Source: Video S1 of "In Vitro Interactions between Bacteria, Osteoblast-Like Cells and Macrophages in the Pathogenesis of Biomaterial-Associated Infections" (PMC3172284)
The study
The authors let bacteria adhere to the plastic PMMA, an implant material, in a parallel plate flow chamber at 37°C, then add human U2OS osteoblast-like (osteosarcoma) cells and film both on the same surface. They compare strains of three bacterial species, with or without macrophages.

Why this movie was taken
It shows one strain, Staphylococcus aureus ATCC 12600, with U2OS cells and no macrophages. Bacteria were seeded to about 1,000 per square cm; U2OS cells then settled for 1.5 h without flow, before medium was perfused slowly (shear rate 0.14 per second) for 48 h. Single-panel phase contrast, with no fluorescent marker or stain. The file opens with a title card; a clock in minutes is printed in the frames and ends at 2880 min (48 h). The methods give one image every 30 min; whether the movie keeps that interval, and exactly when the clock starts, is not stated. Scale bar 20 µm.

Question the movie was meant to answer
How do the U2OS cells and the bacteria each change, if at all, over 48 h on the same surface, and when?

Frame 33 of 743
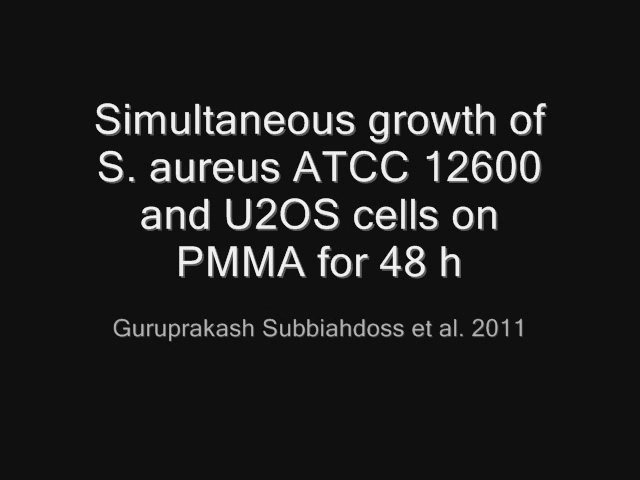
Two very different organisms are about to compete for one implant surface, but this frame is only the title card, so it shows neither of them and says nothing yet about their state.

U2OS cells are human osteosarcoma cells that stand in for bone-forming osteoblasts. In culture they settle as round cells, grip serum proteins adsorbed to plastic through integrins, then use actin to spread, crawl and divide roughly once a day. Staphylococcus aureus is a non-motile coccus about 1 µm across, which sticks through surface adhesins, some of which bind the same host proteins, such as fibronectin. In rich medium it can double in well under an hour, and as it becomes dense its agr quorum-sensing system favours secretion of toxins that can damage host cell membranes.

At 1,000 bacteria per square cm, each coccus has on average about 0.1 square mm of PMMA to itself, so a field on the scale of tens of micrometres could start with few or none. The U2OS cells therefore probably have a head start. With no macrophages to clear bacteria and only slow flow to carry away cells and secreted products, the experiment asks whether the U2OS cells can establish and hold the surface before bacterial growth harms them, and when any reversal comes.

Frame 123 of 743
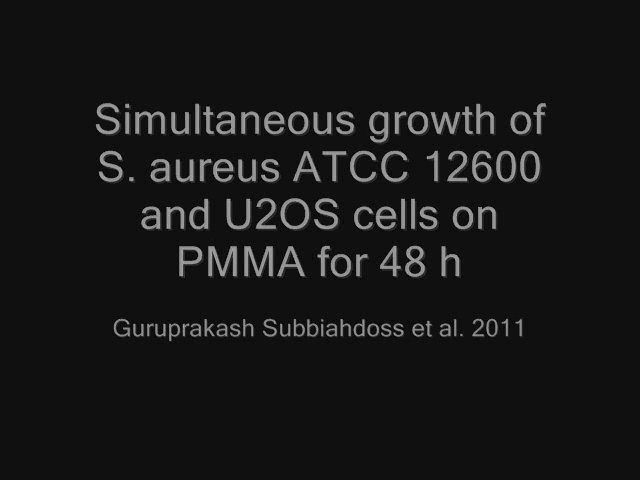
Neither the U2OS cells nor the staphylococci have appeared yet: the title card is still up and fading out, so this interval records no experimental time and says nothing about attachment, growth or damage. The expected head start for the U2OS cells therefore remains untested.

The first phase-contrast frame will give the baseline for judging it. The U2OS cells will already have had at least part of their 1.5 h of settling without flow, depending on when the clock starts, so how far they have flattened will show how well they grip the PMMA. Any cocci visible then would probably be the seeded bacteria or their early offspring. Single cocci about 1 µm across may be hard to tell from debris in phase contrast, so an apparently clean field would not prove that bacteria are absent.

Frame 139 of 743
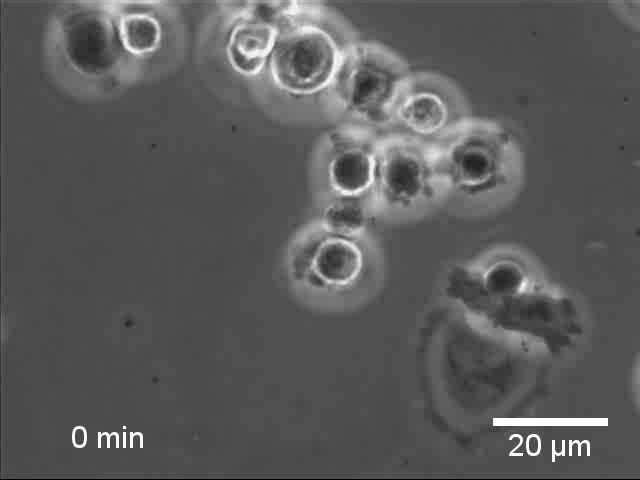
The U2OS cells are in the earliest stage of claiming the PMMA, at 0 min on the movie's clock. Most are still rounded, about 8–12 µm across and tall enough to have strong phase halos, and they sit in a loose chain, probably because they settled as a clump or stuck to each other. Several have ragged, knobbly margins, which could be the first actin-driven protrusions or blebs; one still frame cannot separate them. One cell has gone further, laying down a thin, scalloped skirt roughly 20 µm wide around a flatter body, so integrin-based spreading has probably begun. That suggests the clock starts after some or all of the 1.5 h settling.

The bare plastic holds a few isolated dark specks about 1 µm across, the right size for cocci. At the stated seeding, however, a field this size (about 0.009 square mm) should average only 0.1 bacterium, so many may be debris. Only growth in place will identify S. aureus; there are no obvious colonies yet.

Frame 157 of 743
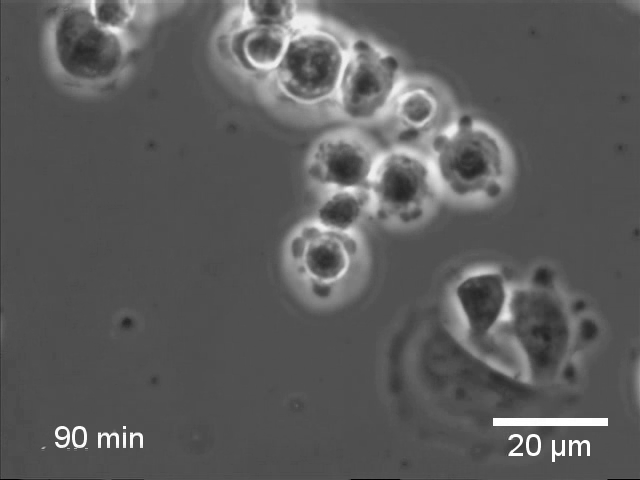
The U2OS cells are gaining their grip unevenly. The already flattened cell has pushed its thin margin roughly 5 µm farther over the PMMA, probably by actin polymerisation against new integrin adhesions. Beside it, a formerly round cell has become angular with a tapering tail, so it too is probably pulling on attachments, while its ragged neighbour has drawn into a compact oval.

The chained cells stay rounded and in place, but now carry distinct round knobs about 2–3 µm wide. These favour blebs over early protrusions: contractile cortex pressing fluid into weakly anchored membrane. Blebbing is common before spreading, though stress or early death could look similar. Sharper focus may exaggerate the change.

The clock's 0 and 30 min views match, as do 60 and 90 min, so this is effectively one step that cannot reveal bleb cycling. One speck on the open plastic has grown from about 1.8 to 3.6 µm², while a neighbouring speck stays near 1 µm². It may therefore be S. aureus already dividing, although the change of focus could account for part of the gain.

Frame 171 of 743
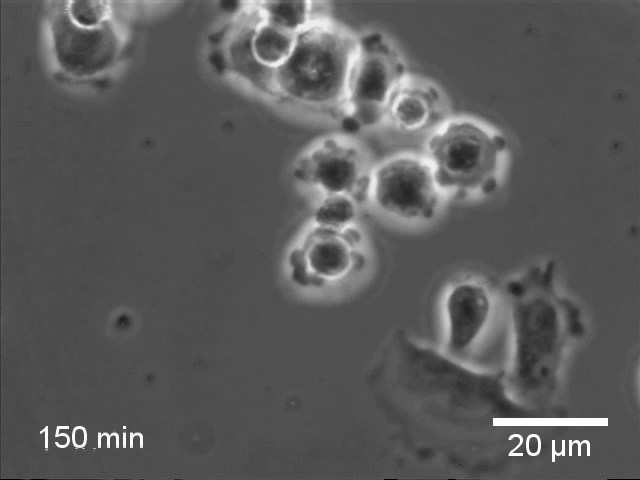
The U2OS cells are still advancing onto the PMMA, and their surface knobs are turning over. The most spread cell has pushed its outer margin several micrometres farther, now edged with small dark folds, probably ruffles where actin-driven membrane lifts instead of gripping. Its inner edge is taut and concave, as expected when actomyosin pulls between anchored corners. The compact oval neighbour has stretched into a column about 20 µm long, and some of its round knobs have given way to spikes; the angular cell has relaxed into a teardrop.

In the chain, one cell has lost most of its lower knobs and become broader, while the lowest has a new cluster on a different side. Such replacement fits live cortical blebbing during delayed spreading, although apoptotic blebs also move.

The 60 and 90 min views match, and so do 120 and 150, so the change falls somewhere between the 60 and 120 min images. The growing speck on the plastic now covers about 4.5 µm² while its neighbour stays near 1 µm², which favours slowly dividing S. aureus over debris for that one speck.

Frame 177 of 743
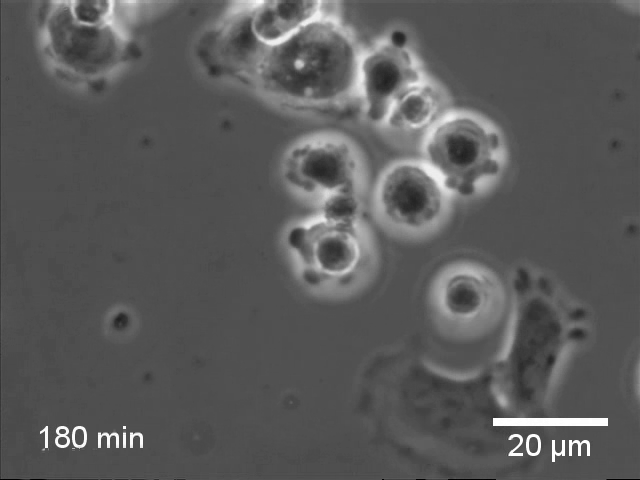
The U2OS cells are gaining and losing grip side by side. The most spread cell has replaced its sharp corner and marginal folds with a broader, smoother skirt, its left side about 2 µm farther out, which fits ruffles giving way to a flat lamella as new adhesions hold. Its neighbour has gone the other way: the teardrop cell has lost its tail and become a small, bright-haloed sphere, probably because its few adhesions failed under actomyosin tension. It looks too small for a typical mitotic cell, though one view cannot exclude division or early injury.

The chained cells are still rounded, but their knobs have moved again and the middle one is now almost smooth. This repeated turnover supports live blebbing, without ruling out stress. The large cell above has new bright, rounded inclusions, perhaps vacuoles.

The growing speck on the PMMA reaches about 5.6 µm², three times its size at 0 min, while a neighbouring speck is unchanged. It is therefore very probably S. aureus, but it lies about 60 µm from the cell that rounded up, so contact with it cannot explain the rounding.

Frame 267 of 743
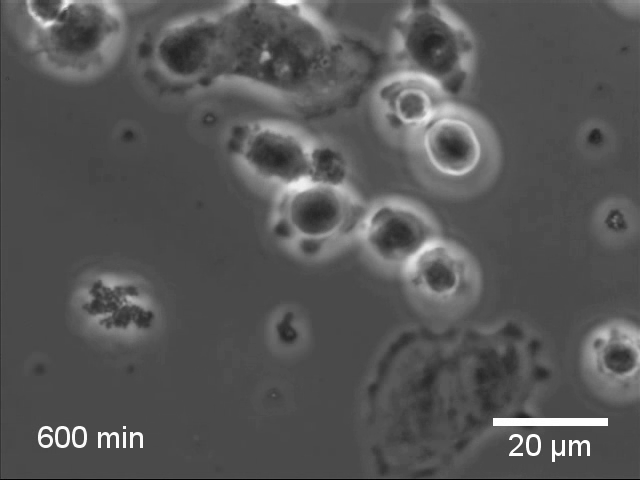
Staphylococcus aureus is now building a colony on the PMMA, while the best-attached U2OS cells keep spreading. The growing speck of roughly 3 µm becomes a visibly granular cluster by 360–420 min, covering about 17 µm² at 420 min, and a lobed one about 12 µm long at 600 min, while an inert speck beside it does not change. Its footprint has grown roughly seven- to tenfold, about three doublings in 7 h, though stacking and shedding could hide faster division. Another speck, nearer the isolated U2OS cell, is becoming granular too. A third clump appears between 540 and 600 min already several micrometres long, so it probably detached elsewhere and landed.

The spread U2OS cell and its column-shaped neighbour have flattened against each other until their boundary is no longer clear. The large upper cell has stretched and put out a thin, ruffled lamella. The chained cells still bleb without spreading after 10 h; slow attachment or stress would both fit, and nothing ties it to the bacteria, which do not visibly touch them.

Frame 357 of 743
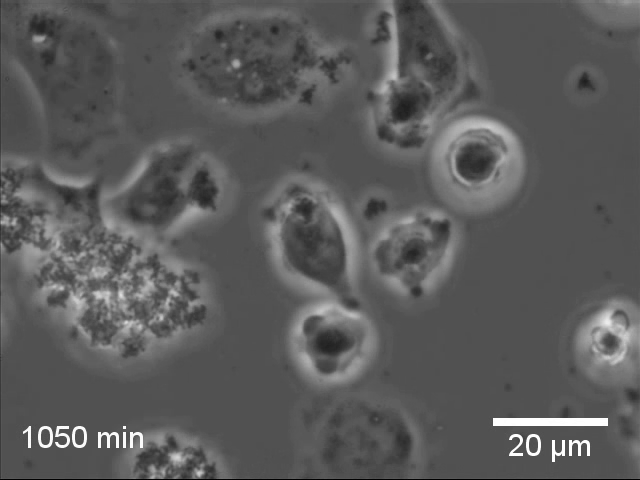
Both sides are still gaining surface, but they are now in direct contact. The main S. aureus colony has grown from about 12 to 28 µm long by 960 min, a four- to fivefold larger footprint with thicker, probably stacked, cocci. By 1020 min it has met a second colony that grew in beside it, so part of its later extent comes from merging.

The U2OS cells have become motile. From 660–780 min the chain breaks up: its upper part becomes a spindle and then moves away, and another cell becomes a teardrop by 840–900. At least these cells were therefore attaching slowly and were not dying, though others still bleb. The two flattened neighbours separate again by 720–780 min, so they had been in contact and not fused.

The clump that had landed on the plastic is gone at 660 min, when one of similar size sits on that pair of cells about 20 µm away; the same cocci may have moved. More cocci gather on the large upper cell by 720 min, and a clump beside the teardrop cell overlaps it by 960. Adhesin–fibronectin–integrin bridges could hold them, but phase contrast cannot separate surface from internalised cocci. A U2OS cell now abuts the main colony. No lysis is visible, although the large upper cell has lost its ruffled lamella and drawn into an oval by 900–960, which may reflect migration or early harm.

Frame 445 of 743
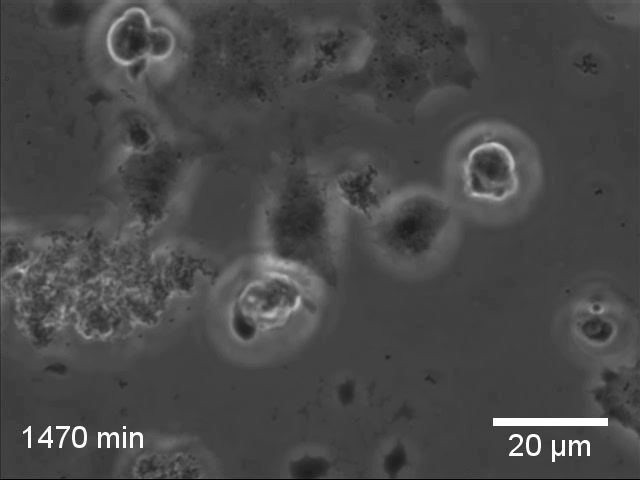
The U2OS cells begin to lose their hold on the PMMA here, one after another from about 1260 min. Until then several are still healthy enough to advance: the lower knobbly cell flattens by 1140 min, confirming its blebs were those of a live cell, the teardrop cell widens and thins, and cells near the top edge join into a flat sheet.

The reversal is staggered. The flat cell at the lower edge contracts by 1260–1320 min and one near the top edge by 1320; both are rounded with large blebs at 1380. The round cell on the right keeps spreading until 1320, then shrinks by 1440. The lower knobbly cell contracts by 1380, and by 1440 one of the two lower cells has detached or piled onto the other. The teardrop cell, the large upper cell and the top sheet remain flat. They look grey and indistinct, but the colony blurs as well from 1320 min, so loss of focus explains at least part of the fading and it cannot be read as lost cytoplasm.

The main S. aureus colony stays near 430–470 µm² in view up to 1260 min, so physical overgrowth cannot explain the failures. Injury of cells that do not touch it suggests secreted toxins, such as phenol-soluble modulins or alpha-toxin. Attached or internalised cocci could also contribute: in other work, phenol-soluble modulins but not alpha-toxin helped kill infected osteoblasts from inside (PMC3653922). Acidification or nutrient loss remains possible.

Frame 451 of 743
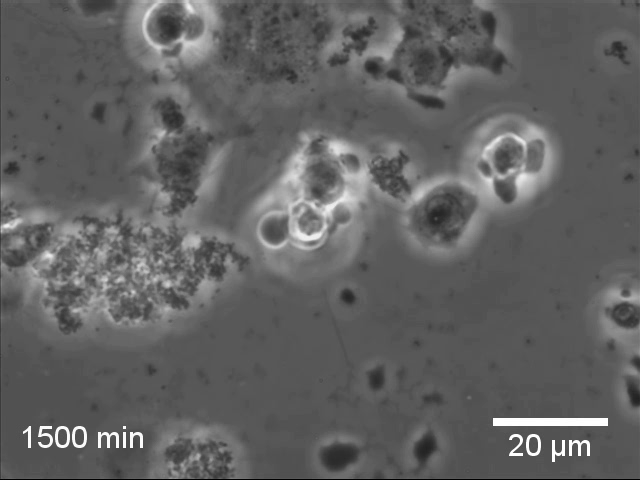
More U2OS cells give up their flat shape in this single 60 min step. The teardrop cell, still flat in the preceding image, has rounded into a compact, bright-edged body with blebs. The injured cell below it has moved about 10 µm relative to its neighbours and now lies against it, carrying a smooth bleb roughly 5 µm wide. The isolated round cell on the right has replaced a nearly smooth outline with several large, phase-dark blebs, and the flat sheet near the top edge is drawing in its margin, leaving dark knobs. Blebs this large suggest membrane separating from a failing cortex, probably with fluid entry after pore damage; apoptotic blebbing could look similar.

The view has been refocused. The teardrop cell's right-hand neighbour, beyond the bacterial clump, is now sharply outlined with a distinct internal body that is probably its nucleus, so its earlier greyness was largely optical. It has not moved or respread, and its death is unproven. The main S. aureus colony shows no clear expansion, but coccus-sized specks thinly dot the plastic; sharper focus may reveal some that were already there. Blebbing of cells not touching the colony still fits diffusible injury, without identifying a toxin.

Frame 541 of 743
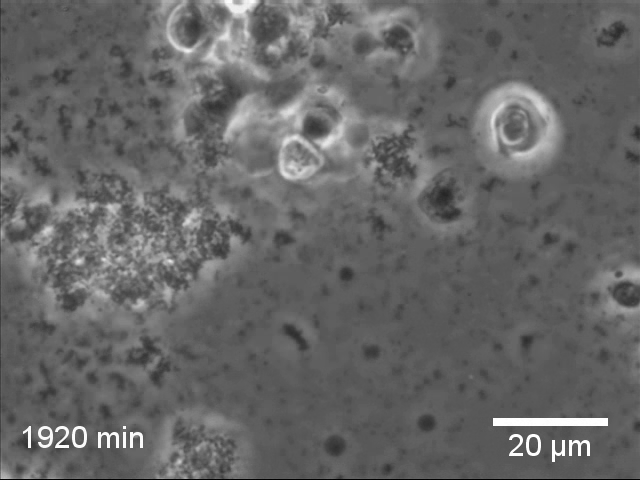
The U2OS cells are passing from injury to probable death, while S. aureus spreads by seeding open PMMA. The blebs on the paired central cells, one of them the former teardrop cell, swell and lose contrast, the largest growing from about 5 to 8 µm, as one cell body condenses into an angular, refractile remnant. On the isolated right cell, separate blebs give way by 1620–1680 min to one smooth envelope around a compact core. Both fit osmotic swelling of leaky membrane detached from the cortex, though late apoptosis could look similar. The last flat cells go too: the sheet near the top edge collapses by 1620 min and the large upper cell by 1680. The teardrop cell's right-hand neighbour loses the rest of its pale cytoplasm between 1740 and 1800 min, making its death likely.

The main colony barely enlarges, yet small clumps multiply across the plastic from about 1680 min, most densely near it by 1920. Shed cocci are probably reattaching and dividing, although upstream bacteria could contribute. In other staphylococcal biofilms, agr-controlled surfactant peptides promote such dispersal (PMC4244807); here that remains a guess.

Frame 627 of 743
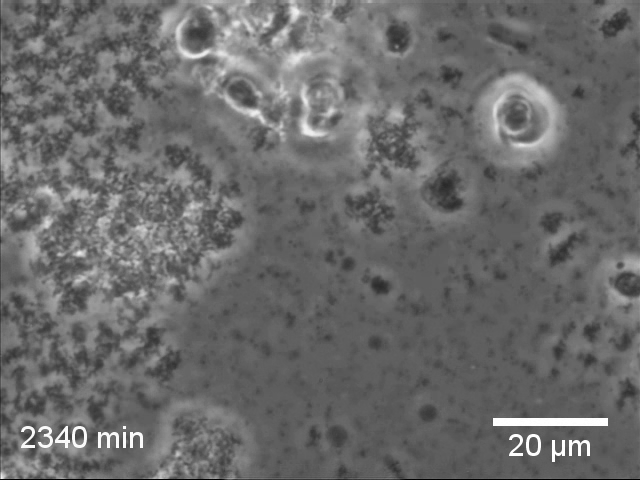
The U2OS cells are now breaking down into remnants, while S. aureus turns scattered clumps into broad cover around the main colony. A cell near the top loses its pale envelope between 1980 and 2040 min, leaving a dark core about 4–5 µm across. The central pair's swollen blebs then disappear between 2040 and 2100 min, leaving two compact bodies in contact; their grey neighbour shrinks into a spindle with strands and adjoining cocci. Membrane rupture after toxin damage or late apoptosis would explain this. Flow alone is an unlikely cause, since shear stress here is only about 0.1 mPa. The isolated right cell keeps its envelope, but no cell respreads.

Clumps beside the main colony have enlarged and begun merging, so local cover roughly doubles from 1920 min and is levelling off by 2190–2280. A new clump beside the shrunken cell to the right of the central pair has become an 8 µm microcolony. The main colony barely expands, probably because shedding offsets division or nutrients limit its interior. Some clumps on the sparsely covered central plastic appear and vanish, so attachment there is often temporary; uneven cover may reflect flow-directed deposition.

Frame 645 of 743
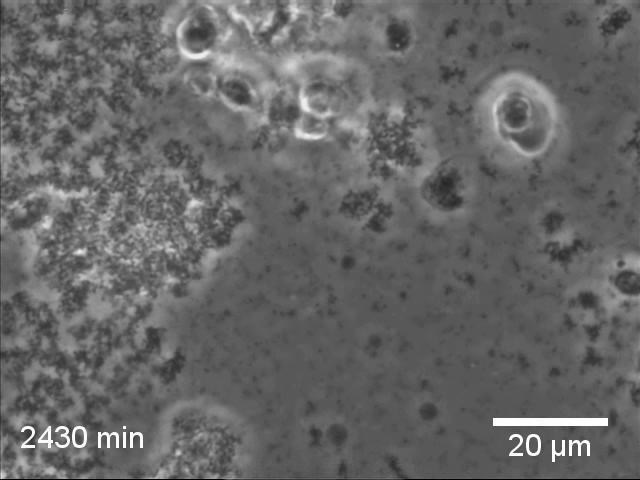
The dead or dying U2OS cells keep coming apart passively, while S. aureus gains and loses cover locally. By 2370 min, the spindle-shaped remnant's fine strands have given way to a ring-like vesicle about 4 µm wide on one side and a blurred grey lump on the other, and a clearer constriction divides the neighbouring pair. Membrane fragments resealing or swelling would explain the rounded forms, though a slight focus shift may exaggerate the change. The isolated right cell's envelope bulges to one side around an unchanged core, probably because membrane without cortical support yields to swelling; nothing suggests renewed spreading.

A roughly 3 µm clump vanishes from the sparse central plastic, supporting weak or temporary attachment there, while the microcolony beside the shrunken cell to the right of the pair gains a dark lobe. The main colony's edge holds. From 2370 to 2430 min even tiny specks match, so the image may be repeated and cannot prove that growth has stopped.

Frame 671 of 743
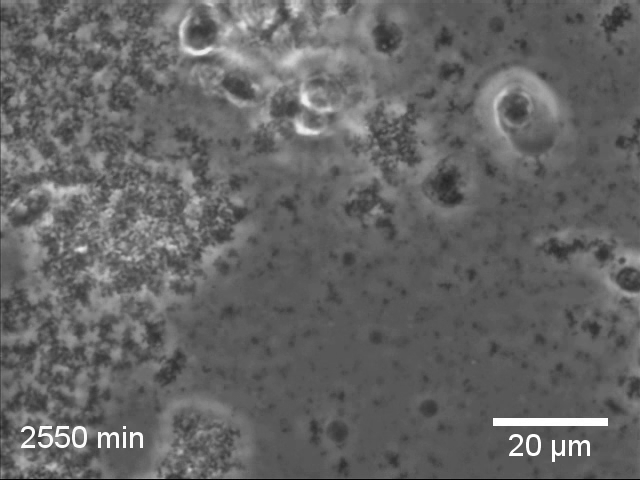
The U2OS remnants go on leaking and breaking down passively, while S. aureus rearranges its cover more than it extends it. The isolated right cell keeps its dark core, but its envelope loses much of its lower bright rim by 2460 min and is fainter still at 2550. Cytoplasm escaping through permeable membrane would lower its optical density, though focus may contribute. The ring-like vesicle beside the spindle remnant also blurs, and the small dark body near the top edge shifts about 2 µm, as a weakly held remnant would.

Separate bacterial clumps near the right-edge cell disappear or regroup by 2460 min into a strand reaching toward it, too abruptly for division alone. Cocci probably detached and stuck together again, perhaps on cell debris or matrix. Small clumps also appear just off the main colony, whose edge holds, while the central plastic stays sparse. The 2460 and 2520 min views match closely, so they cannot show a pause in growth.

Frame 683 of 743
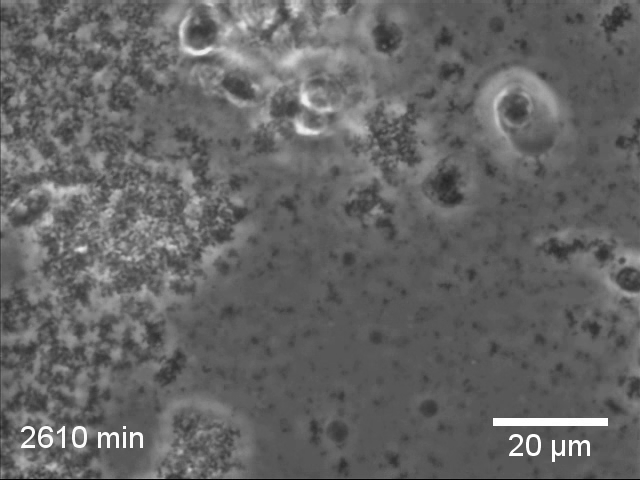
Neither the U2OS remnants nor S. aureus visibly changes between 2550 and 2610 min. The right-hand cell keeps its pale envelope and core, the colony margin holds, and even isolated specks on the sparse central plastic stay in register. Cocci loosely held in moving medium should shift at least slightly over an hour, so this is probably one image repeated under three clock values. It therefore cannot show that division, shedding or leakage has paused.

The same matching occurred over 2370–2430 and 2460–2520 min, so this late stretch effectively samples the surface about every 90 min. That softens my claim that the bacterial strand near the right-edge cell formed too abruptly for division alone: it may have had up to 90 min, enough for growth to contribute, although the loss of separate clumps still points to detachment or regrouping. The U2OS cells' failure to respread remains the firmer conclusion, because it holds across many distinct images.

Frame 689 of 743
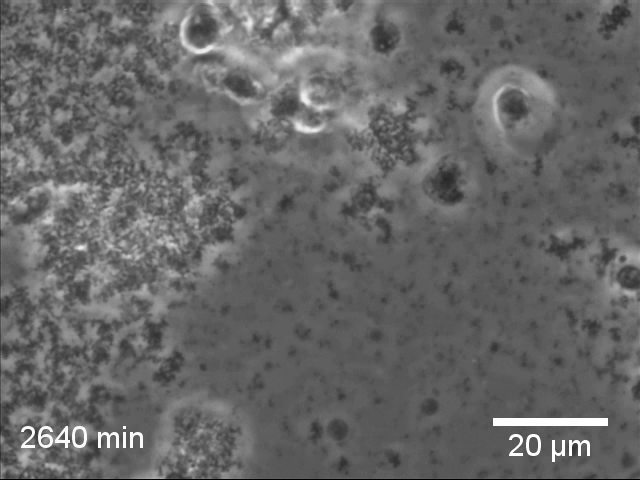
The isolated right-hand U2OS cell continues to lose what remained of its cytoplasm, while S. aureus again reshuffles its cover. By 2640 min the grey lobe filling the lower part of that cell's envelope has paled, leaving only a faint trace at its lower edge, and the rim around the dark core is less complete. Leakage through a permeabilised membrane, sparing a condensed nucleus, would explain this, and it makes death likely in a cell whose envelope had outlasted most others.

The bacterial strand near the right-edge cell has broken into separate clumps, so cohesion there was weak and shed or shifted cocci explain it better than growth. Specks on the central plastic occupy new positions, some as small clusters, but cover stays sparse, consistent with continuing attachment and loss. The main colony holds its outer edge while its texture rearranges and a gap along its lower side becomes clearer, suggesting local detachment. If the preceding views were repeats, these changes span up to 90 min.

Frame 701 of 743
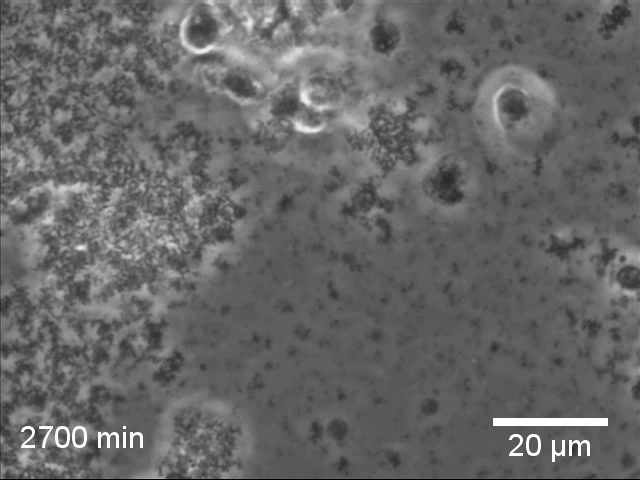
Neither the U2OS remnants nor S. aureus visibly changes between 2640 and 2700 min. The isolated right-hand cell keeps its faded envelope around the dark core, the clumps near the right-edge cell stay separate, and the ragged lower margin of the main colony holds its outline. Even the smallest specks on the sparse central plastic remain in place, although that cover had rearranged by 2640 min, so this is probably again one image shown under several clock values. It therefore cannot show that S. aureus has stopped dividing or shedding, or that leakage from the cells has ended.

What carries over is the state of the surface at about 2640 min: bacteria cover much of the PMMA around the main colony and thinly dot the rest, while no U2OS cell shows a spread, intact body. With about 3 h of clock time left, nothing yet suggests that the U2OS cells are recovering.

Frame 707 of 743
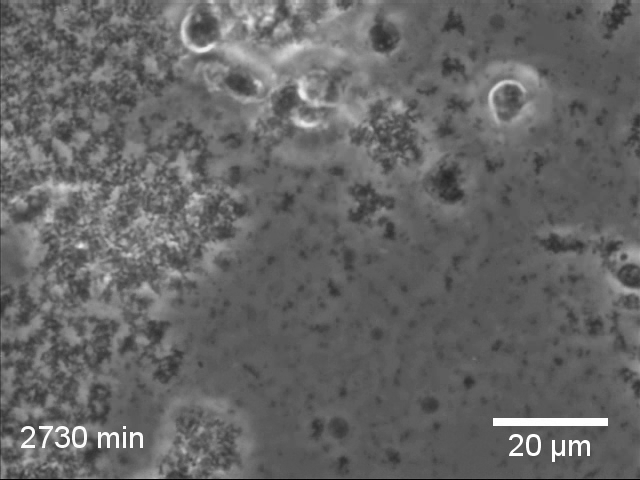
The isolated right-hand U2OS cell is now probably losing the membrane shell itself. The last of its grey lower lobe disappears and its envelope draws up from about 13 to 8 µm across around the core, which gains a sharper, more complete bright rim. A permeable membrane that can no longer hold swelling pressure would sag or shed in this way. The gain in contrast is probably partly optical, and not a sign of recovery, since no margin spreads onto the PMMA. The grouped remnants nearer the main colony keep their places with only small outline changes.

S. aureus continues to exchange cocci locally. The microcolony beside the shrunken cell to the right of the central pair becomes more compact, and the clumps beside the right-edge cell close up into a short band, so this patch repeatedly regroups. Specks on the central plastic rearrange without filling it, and the main colony's edge holds, which fits division offset by detachment. If the preceding views were repeats, these changes took up to 90 min.

